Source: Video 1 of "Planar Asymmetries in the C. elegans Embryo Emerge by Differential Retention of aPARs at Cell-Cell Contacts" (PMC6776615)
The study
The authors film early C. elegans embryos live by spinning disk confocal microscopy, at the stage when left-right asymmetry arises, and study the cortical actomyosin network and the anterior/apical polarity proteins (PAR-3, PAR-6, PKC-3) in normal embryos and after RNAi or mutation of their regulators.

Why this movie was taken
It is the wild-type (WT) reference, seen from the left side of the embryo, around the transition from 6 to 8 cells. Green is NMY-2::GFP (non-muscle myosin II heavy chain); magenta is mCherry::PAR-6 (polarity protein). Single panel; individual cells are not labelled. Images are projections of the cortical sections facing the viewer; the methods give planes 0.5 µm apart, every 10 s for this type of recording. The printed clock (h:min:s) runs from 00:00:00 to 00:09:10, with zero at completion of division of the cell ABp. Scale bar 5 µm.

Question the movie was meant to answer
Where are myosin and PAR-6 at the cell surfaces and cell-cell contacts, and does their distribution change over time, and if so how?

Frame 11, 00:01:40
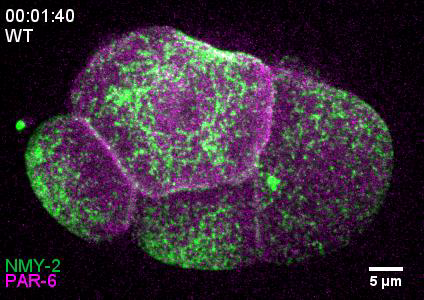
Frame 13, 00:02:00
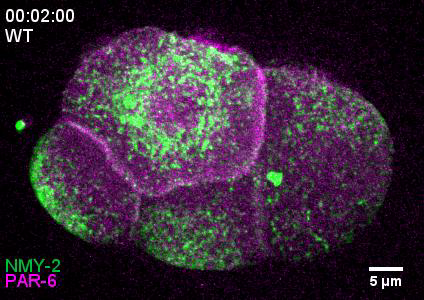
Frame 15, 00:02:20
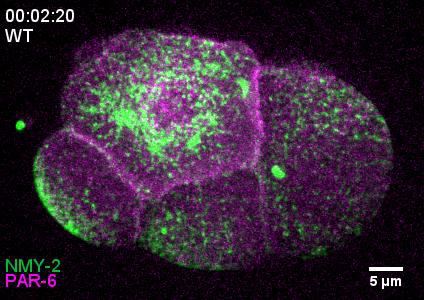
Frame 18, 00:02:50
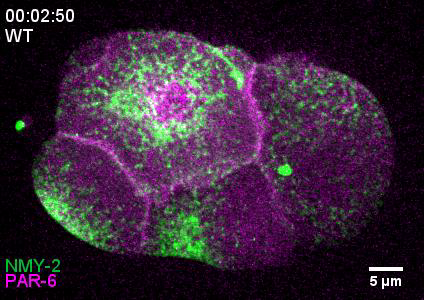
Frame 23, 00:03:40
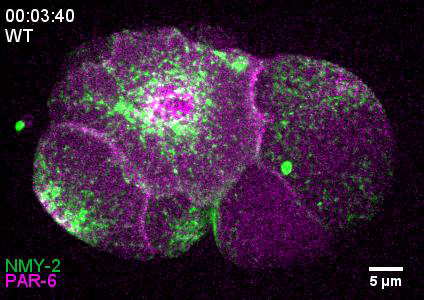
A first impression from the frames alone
PAR-6 is kept selectively at the P2 contact although myosin withdraws from both the P2 and the EMS contacts. Seen: NMY-2 pulls away from the P2 border (01:40-02:00) and from the EMS border (02:00-02:50). PAR-6 brightens and persists at P2 until about 05:30, holds at ABal, and fades at EMS before a furrow is clear. Inference: myosin withdrawal alone does not decide whether contact PAR-6 leaves. Something specific to the neighbour probably does, such as P2 signalling, adhesion, or unequal PAC-1/CDC-42 regulation. The result would be a planar, neighbour-dependent asymmetry in one cell that also builds a medial domain. Contact tilt is the main alternative.

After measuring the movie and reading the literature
Polarity protein stays at two borders, fades ventrally
In the left cell of an early worm embryo the polarity protein PAR-6 stays at the borders with the cells behind and in front but weakens at the border with the cell below as that cell nears division; the paper already reports retention at the rear border, and its pictures show the ventral weakening without measuring it.

What cannot be tested here comes first: no membrane marker was filmed with PAR-6, and neither P2 nor EMS was removed, so cause is open.

As ABpl settles on the left of the embryo, myosin leaves its borders for the middle of its outer surface. PAR-6 does not leave all borders alike. In Video 1, PAR-6 contrast at the P2 border goes 69, 49, 72, 77 over three minutes; at the ventral EMS border 62, 49, 42, 36; at ABal 52, 68, 74, 67. Tracing inside cells gives 3 to 10. Myosin falls at both P2 and EMS.

The pattern of P2 holding and EMS falling appears in 3 of 3 measured wild-type left-side embryos, two with PAR-6 and one with PKC-3. On the right side, one embryo, the P2 border again loses myosin and keeps PAR-6, but the EMS borders fall little, 48 to 39 and 66 to 51. So P2 retention without myosin repeats; strong EMS loss is shown only on the left.

The first reader's wording needs narrowing. PAR-6 is not kept only at P2, because ABal keeps it. EMS fades from time zero and in step with myosin, so at that border nothing shows the two are uncoupled. Mutants are mixed: EMS still falls in one pac-1 embryo while P2 holds, both fall in one gsk-3 movie, yet another gsk-3 embryo in Fig. S3A keeps its EMS line. Tilt is not excluded, though EMS line width is stable and MOM-5 stays strong there in another embryo.

Most of this is the paper's own result. It reports PAR-6 and PKC-3 kept at contacts during flow, enriched at P2, PAR-3 kept only at P2, and CDC-42 regulation uncoupling PAR-6 from flow. It plots P2 against ABal in Figs 3, 5 and S4 and not EMS, though EMS weakening shows in its images.

My reading is retention by local CDC-42 activity (about 60%), supported by its sensor at P2 and ABal but not clearly EMS (Fig. S6A) and by ECT-2 leaving EMS (Fig. S8). Against it, ABal shows little ECT-2 at 100 s yet holds PAR-6. EMS mitosis and flow are likely contributors; this same interface loses E-cadherin on its E half before EMS cytokinesis ends (PMC8484649). P2 signalling is untested. What is left as new is a set of numbers for one ventral border.

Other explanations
1. EMS mitosis and ABpl spreading over the furrow: about 50% as a contributor, 20% as the whole cause of the EMS fall. For: timing; HMR-1 at this interface becomes polarised and leaves the E side just before cytokinesis completes, Wnt dependent (PMC8484649). Against: fading starts at time 0, and the right-side EMS contacts of the same dividing cell fall less.
2. Removal by myosin flow at EMS, retention elsewhere: about 35% as a contributor. For: rank correlation 0.80 at EMS; the S3A gsk-3 embryo, with weak flow, keeps EMS PAR-6. Against: in Video 3, also gsk-3, EMS falls early.
3. Tilt or projection: about 15% as the whole cause. For: oblique contact, few planes, pac-1 EMS profile slightly broader (7.4 to 7.9 px). Against: integrated signal falls with the peak (415 to 247, P2 486 to 546), width constant in wild type; MOM-5 stays strong at EMS at 200 s, in a different embryo.
4. Two membranes: ABal may contribute its own PAR-6. The authors argue P2 adds almost none, so this cannot explain P2.
5. P2-specific Notch or Wnt signal, the first reader's idea: untested; MOM-5 is higher posteriorly, correlation only. About 20% as a required input.
6. PAC-1/HMR-1: HMR-1 is high at EMS and ABal, low at P2, but ABal keeps PAR-6 and EMS still falls in 1 of 1 pac-1 mutant. About 10%.
7. Bleaching or display: excluded as sole cause; P2 and ABal hold in the same frames.

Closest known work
PMC6776615 (opened): nearest. Same movie, same claim of retention at P2 during myosin flow, same CDC-42/PAC-1 account. What differs: it compares P2 with ABal only and does not quantify EMS.
PMC8484649 (opened in part): HMR-1 at the EMS-ABpl interface becomes polarised and vanishes from the E side before cytokinesis completes, Wnt dependent. Same contact and time; no PAR-6 measurement in the passages read.
Anderson 2008 (PAC-1 excludes PAR-6 from contacts), Chan and Nance 2013 (CGEF-1, ECT-2), Klompstra 2015 (HMR-1 and PAC-1): known only as cited in PMC6776615, not found by my searches.
Left as new: only the numbers for the ventral contact.

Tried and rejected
"Selective for P2": rejected, ABal holds. "EMS as neighbour clears PAR-6": weakened, right-side EMS contacts fall only 48 to 39 and 66 to 51. PAC-1 as cause of the P2/EMS difference: difference remains in 1 pac-1 mutant. Tracing noise: interior null 3-10 in Video 1, up to 13 in other movies. Search-width test (5, 9, 13 px) was run on mutants: same direction in pac-1; in gsk-3 values at 5 px fall close to the null late on, so those are weak. Tilt: not excluded without a membrane marker. Literature searches found no report of PAR-6 at ABpl-EMS.

